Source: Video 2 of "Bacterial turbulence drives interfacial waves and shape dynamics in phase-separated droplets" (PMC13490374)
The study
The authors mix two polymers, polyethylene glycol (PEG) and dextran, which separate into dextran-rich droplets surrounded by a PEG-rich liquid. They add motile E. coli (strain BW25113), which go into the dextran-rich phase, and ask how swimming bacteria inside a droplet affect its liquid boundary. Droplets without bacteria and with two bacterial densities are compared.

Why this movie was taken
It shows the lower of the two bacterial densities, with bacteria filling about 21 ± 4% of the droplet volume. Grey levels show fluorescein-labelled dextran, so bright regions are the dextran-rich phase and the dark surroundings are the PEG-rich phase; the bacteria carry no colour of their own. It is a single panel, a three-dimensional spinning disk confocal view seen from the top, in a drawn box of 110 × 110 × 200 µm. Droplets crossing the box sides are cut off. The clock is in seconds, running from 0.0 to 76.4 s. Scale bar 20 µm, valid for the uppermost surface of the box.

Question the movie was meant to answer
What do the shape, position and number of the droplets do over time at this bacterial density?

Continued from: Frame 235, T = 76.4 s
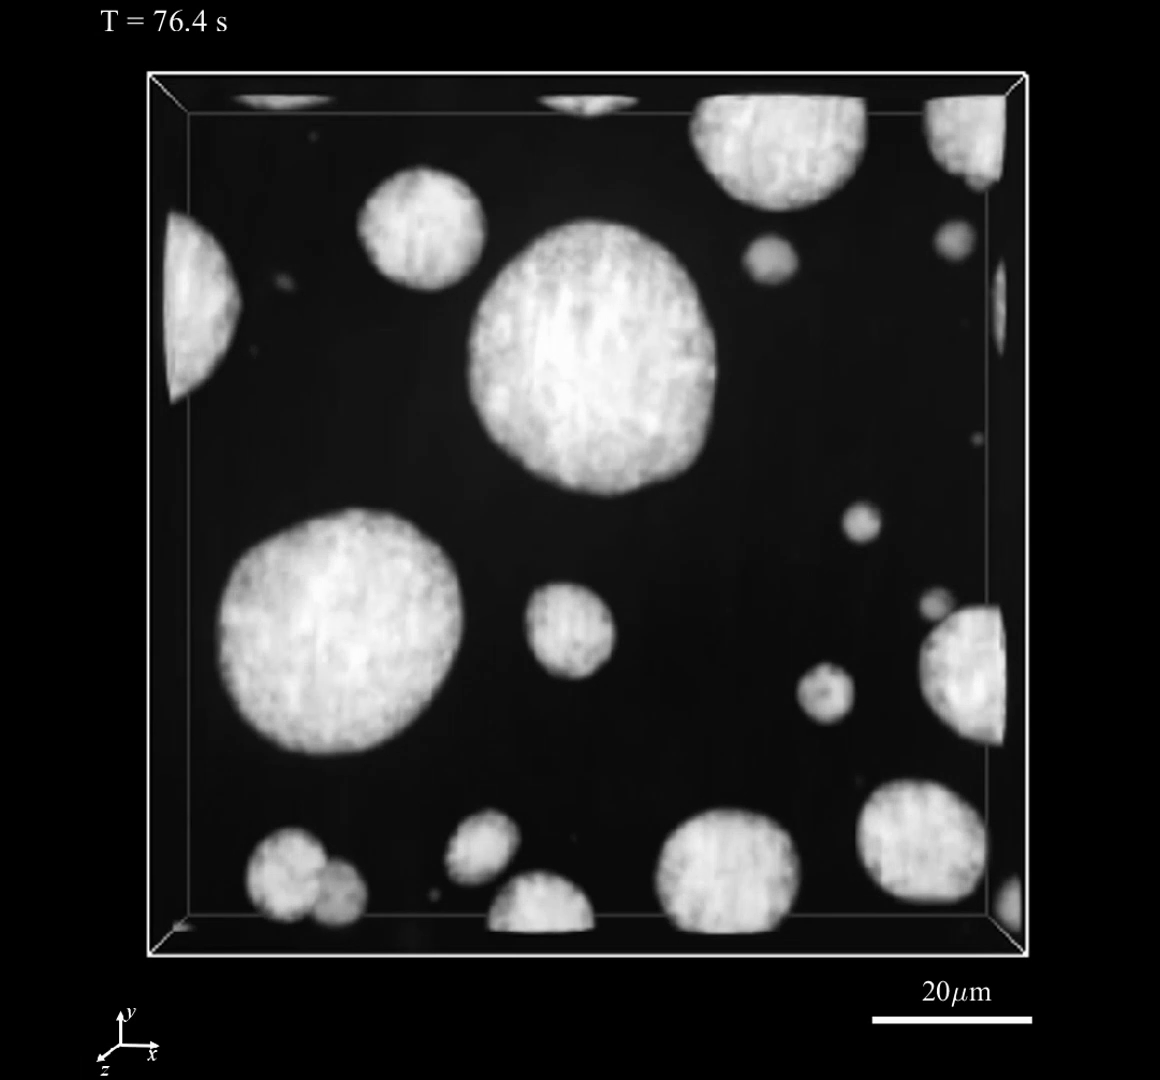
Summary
Motile E. coli confined in dextran-rich droplets push on a liquid boundary whose tension pulls it back toward a sphere. From 0.0 to 76.4 s neither side wins: the large droplets approach roundness (central droplet, 63.6 and 73.6 s) but are soon deformed again. The central droplet reaches about 38 by 29 µm at 22.9 s and about 40 by 30 µm at 68.6 s; its typical length-to-width ratio is 1.1. It and its neighbours show changing long axes, blunt points and flat or slightly hollow flanks, often altering within 0.7-1.4 s. Passive relaxation should only round them, so the swimmers probably supply local, short-lived stress, although individual cells are not resolved and this movie has no bacteria-free control.

The droplets also drift by micrometres and repeatedly coalesce. Five fusions are well supported (6.4-7.1, 20.0-20.7, 25.0-25.7, 50.0-50.7 and 65.7-66.4 s), a sixth is probable at 69.3-70.0 s, and another is likely at 32.1-32.9 s. The products round up within about a second. No droplet visibly divides, and the elongation is similar in the first, middle and last thirds.

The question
At this density the droplets keep changing shape without settling, yet stay compact and whole. The movie answers this clearly: compare the central and lower-left droplets at 0.0, 21.4, 35.0, 55.7 and 76.4 s.

Position is partly answered. Most droplets wander a few micrometres; the central one moves about 7 µm over the whole movie, while the lower-left one ends within a micrometre of its start. Activity cannot be fully separated from flow.

Number is partly answered. Fusion lowers it, about once every 11-15 s in this field, and no division is seen; about two dozen visible droplets become about twenty, but others enter, leave or emerge from other depths. The paper's companion coarsening movie shows droplets at this bacterial density larger and fewer than bacteria-free ones at the same labelled times, for example 8.5 min, which suggests that bacteria speed coarsening.

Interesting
First, points, corners and hollow flanks (57.9-59.3, 65.0, 68.6, 74.3 s) suggest that stress is concentrated at patches of boundary. Swimmers may gather there because curvature traps them, as in simulated vesicles holding few swimmers (PMC5039690), or collective jets of swimmers may strike the boundary; the paper's flow movie shows such jets in larger droplets. I am moderately sure that the forcing is local, less so about which mechanism. Fluorescent bacteria imaged with the boundary would test whether cell density or flow precedes each bulge; non-motile mutants should abolish it.

Second, contact often fails to produce fusion, but fusion is fast once it begins; at 20.7 s a merged pair is caught still lobed, and 0.7 s later it is smooth. Drainage of the PEG-rich film may be limiting, and activity could either thin the film or pull droplets apart. I am moderately sure of the delay, since depth overlap can mimic contact. Measuring three-dimensional contact times with motile and non-motile cells would test it.

Third, the central droplet's 7 µm shift exceeds the thermal diffusion expected for a body this large, and the similarly large lower-left droplet does not share it, which argues against one uniform flow. Swimmers may propel it, but my confidence is low because some other neighbours shift the same way. Tracer beads in the PEG-rich phase would reveal background flow.

